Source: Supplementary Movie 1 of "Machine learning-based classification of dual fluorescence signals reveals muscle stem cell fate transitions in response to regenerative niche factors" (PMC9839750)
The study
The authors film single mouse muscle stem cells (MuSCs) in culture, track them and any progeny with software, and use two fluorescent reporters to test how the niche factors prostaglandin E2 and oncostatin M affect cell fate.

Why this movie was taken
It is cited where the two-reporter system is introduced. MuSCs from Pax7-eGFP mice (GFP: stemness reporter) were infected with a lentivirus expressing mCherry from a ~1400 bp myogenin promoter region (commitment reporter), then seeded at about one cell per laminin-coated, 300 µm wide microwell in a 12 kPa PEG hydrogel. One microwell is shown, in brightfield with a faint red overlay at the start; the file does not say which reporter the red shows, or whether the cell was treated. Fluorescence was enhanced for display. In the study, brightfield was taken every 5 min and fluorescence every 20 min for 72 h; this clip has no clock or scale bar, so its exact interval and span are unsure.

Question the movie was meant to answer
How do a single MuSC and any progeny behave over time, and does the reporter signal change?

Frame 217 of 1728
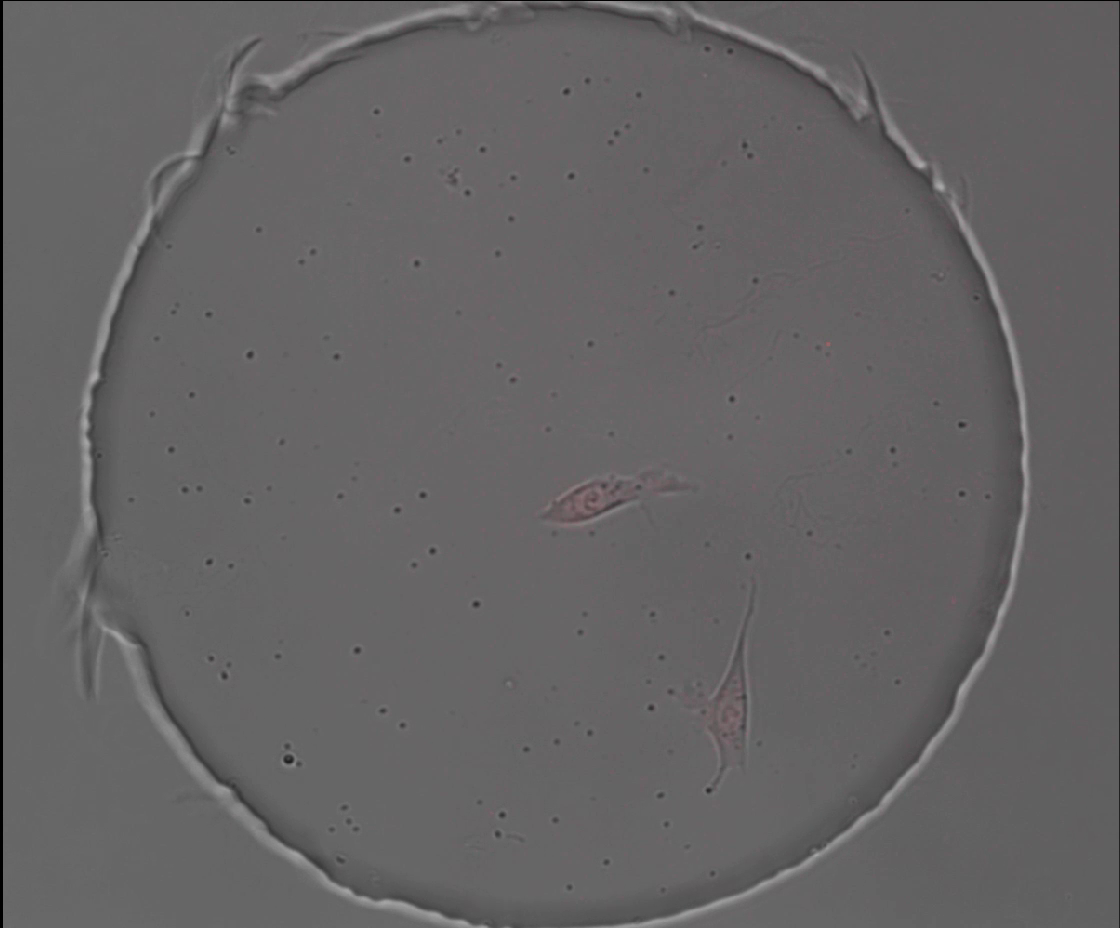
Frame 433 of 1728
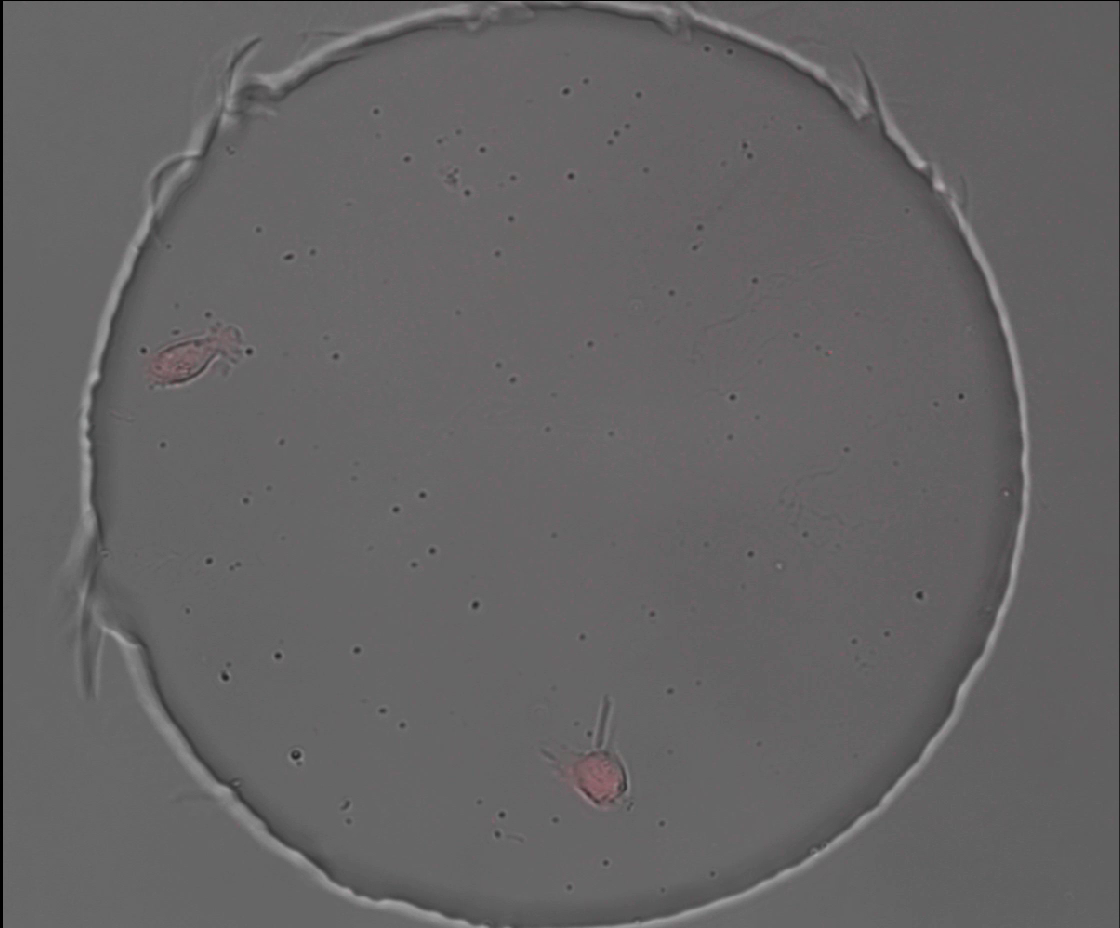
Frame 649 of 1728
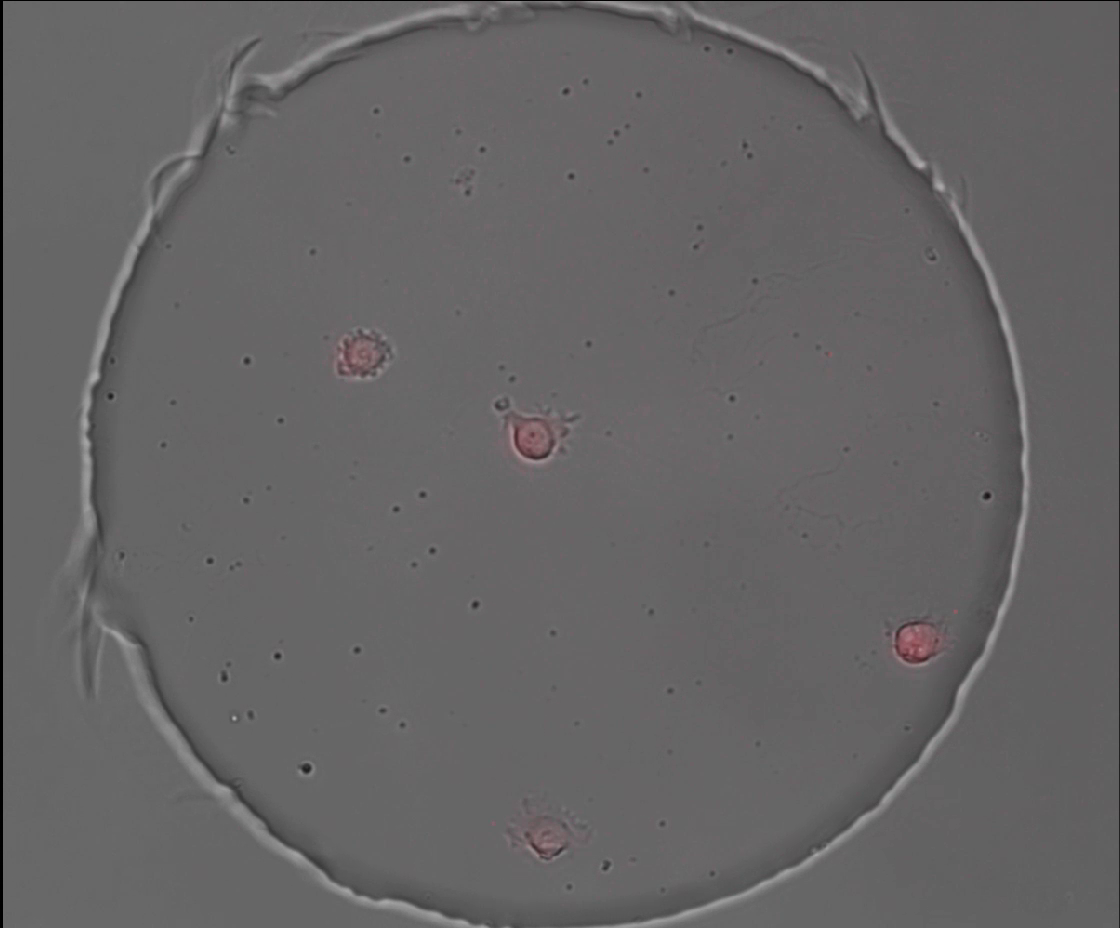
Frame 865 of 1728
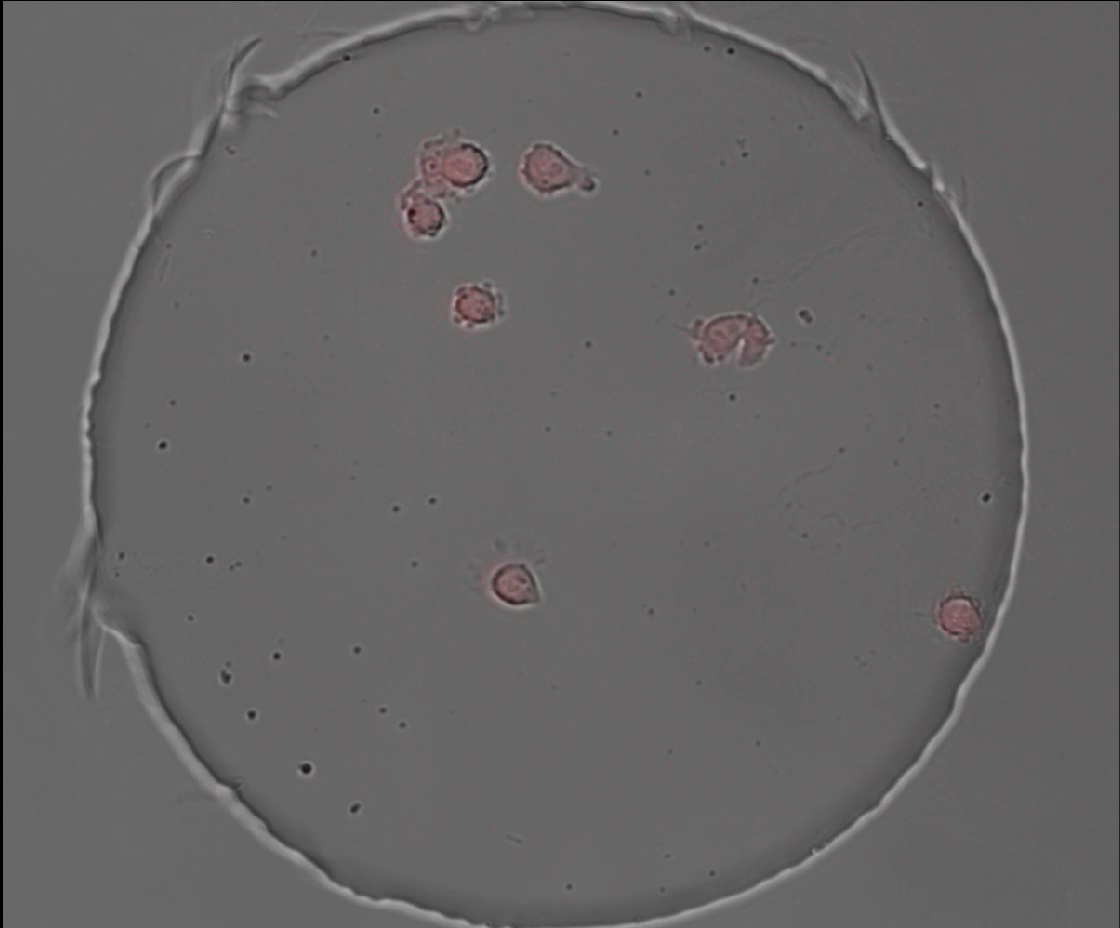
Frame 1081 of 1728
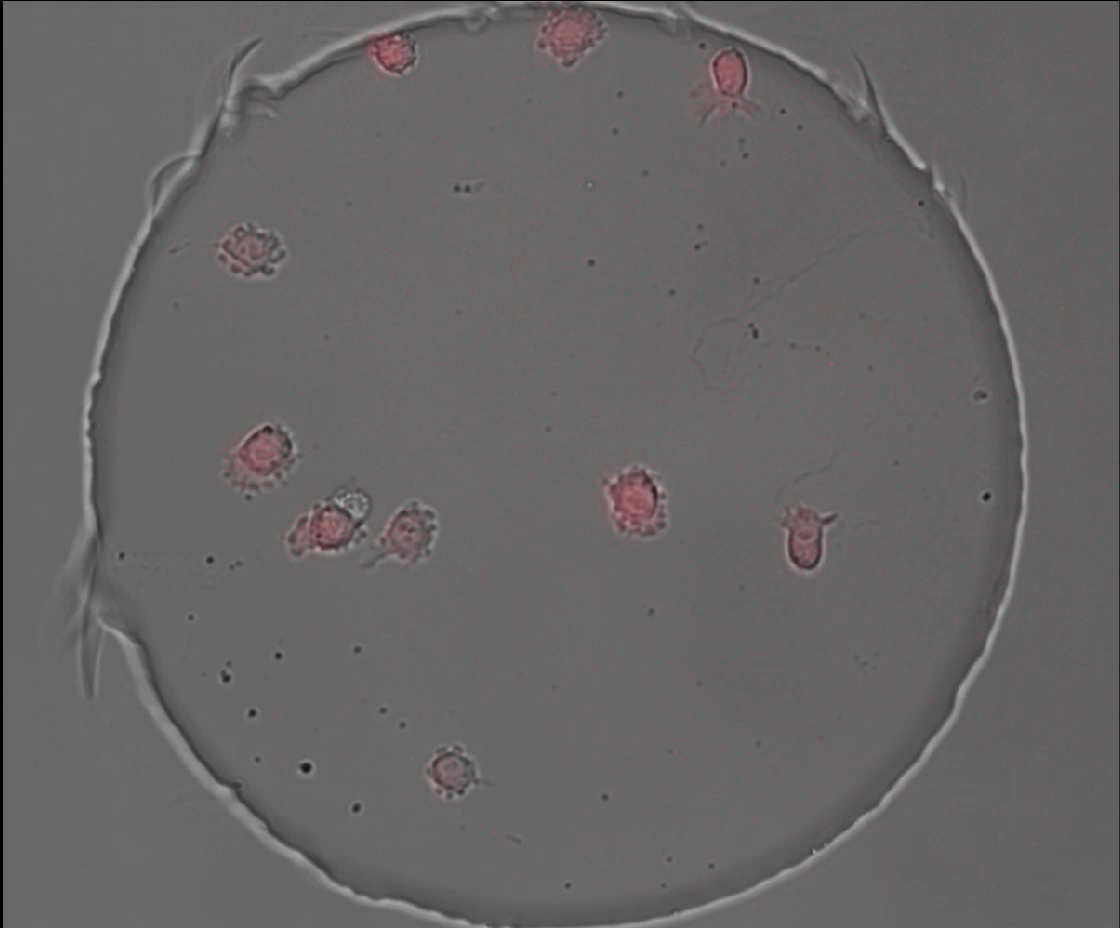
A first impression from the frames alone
Division tempo appears to run in families rather than being set by the shared medium. Seen in the notes' tracking: the founder's two daughters split within about three frames of each other (466, 469). One daughter's progeny then both divided early (by 757 and 763) and the other's late (by 853 and 919). On the assumed 72 h scale these are roughly 12 h against 16–19 h. Inference: all four shared one well and one medium, so the split suggests inherited size, growth state or cell-cycle regulator levels. The faster pair was also the brighter at 649, so reporter content may track growth state and not fate. This is one clone, and the last division is assigned by elimination.

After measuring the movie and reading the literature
Sister muscle stem cells divide at similar times
In one filmed clone of mouse muscle stem cells, one pair of sisters divided after 12 hours and their two cousins after 16 and about 19 hours, but two families in one clone cannot show that tempo is inherited, and the gap was not seen in the six of eight next-generation cells that could be timed.

The test this claim needs, sister against cousin correlation over many clones, cannot be run here. What can be run does not support more than chance: two families of two cells give a permutation probability of one third.

The observation itself holds. Red overlays recur every eight file frames, which with the stated imaging intervals gives 2.5 min per file frame. The founder split by frame 58 and its daughters by 466 and 469, after about 17 h. The lower-right daughter's daughters split by 757 and 760, after 12.0 and 12.1 h; the upper-left daughter's by 850 and 916, after 16.0 and 18.75 h. The one close meeting between families showed no swap. The last division is by elimination, but if it belonged to another cell the slow cell would be slower still.

In 12 of 12 fluorescence frames, repeats on the same four cells, both fast cells carry more red than both slow ones, and their mother did in 2 of 2. The founder's daughters were nearly equal in three of four early frames and twofold different in the fourth, so when the difference arose is unsettled. What red reports is unknown and the display is enhanced.

If tempo ran in families it should persist. I did not see it in the six of eight next-generation cells timed: 9.3, 10.7 and 12.1 h against about 10.5-11 h. This is weak: one fast-family cell died, one slow-family cell was not scored, and the slow-family times are by elimination. Movie 2's four granddaughters show a family gap below 3 h under any pairing; Movie 3 has too few divisions. The bright mother was only 3-9% larger in area; regulators were not measured.

The likeliest account is ordinary sister resemblance. Cycles of sisters and cousins are known to correlate while ancestral correlation fades, with inherited size and cycle speed proposed as the cause (PMC7018508), and satellite-cell cycles are known to run from about 5 to 18 h (PMC3157006). The source paper plots trees in which sister pairs match (PGE2) and in which two sisters differ about twofold (vehicle), and weights daughter lifetime difference most in its classifier. No sister or cousin correlation was found in the text read. Seen: timing and brightness in four cells. Untested: inheritance and cause. Trees from the paper's 18 or more clones per condition would settle it.

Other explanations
(1) Pure chance in four independent cells, about 20%. For: p = 1/3. Against: B sisters differ by only 0.1 h.
(2) Local environment, about 5%. Cell A2 spent roughly frames 487-601 at or near the wall; but cells roam the whole well and B2 also touched it.
(3) Fate difference, with the slow family more committed, about 3%. The slow family was dimmer in red, and the file does not say which reporter red is.
(4) Identity swap or wrong clock, about 2%.
Mechanism within the best explanation, untested: inherited growth state or cell-cycle regulators. For: mother B and her daughters were redder, and B slightly larger (3-9% in area). Against: no sign that it persisted; no regulator was measured; red can vary with thickness or focus.

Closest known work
Nearest: PMC7018508 (passages opened), deep lineage trees of neuroblastoma and mouse ES cells. Same: cycle lengths correlate within a generation up to second cousins while ancestral correlation fades fast; explained by inherited size and cycle speed, the reader's own mechanism. Differs: many trees, other cell types; its positive cousin correlation argues against large standing gaps between cousin families. What is left as new here: only a single muscle stem cell example, with no test.
PMC3157006 (passages opened): 244 mouse satellite cells on fibres. Same: variable cycles, 5.1-17.8 h after the first division (mean 10.0) and 4.8-13.3 h after the second (mean 7.9); later timing not strongly correlated with the initial division. Differs: no sister or cousin correlation in the passages read.
PMC12271079 (abstract only, not opened): model of lineage cycle correlations.
PMC6303304 (abstract only, not opened): sister correlations in other cells.
PMC9839750 (source, opened): Fig. 2f trees.

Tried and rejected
Automatic linking of the four cells failed for A1 after about 694; by-eye tracks were used. Unequal red at the founder's division: not seen in 3 of 4 early frames, seen in frame 97, so unsettled. Inherited size: weak, 3-9% in area between mothers. Persistence of the fast family: not seen in 6 of 8 scored cells, but not excluded. Movie 3 as a test: too few divisions. Not run: sister, cousin and unrelated correlations over many clones (data not available here); tests of regulators or volume; Fig. 2f beyond reading by eye; Fig. 4 as an image.

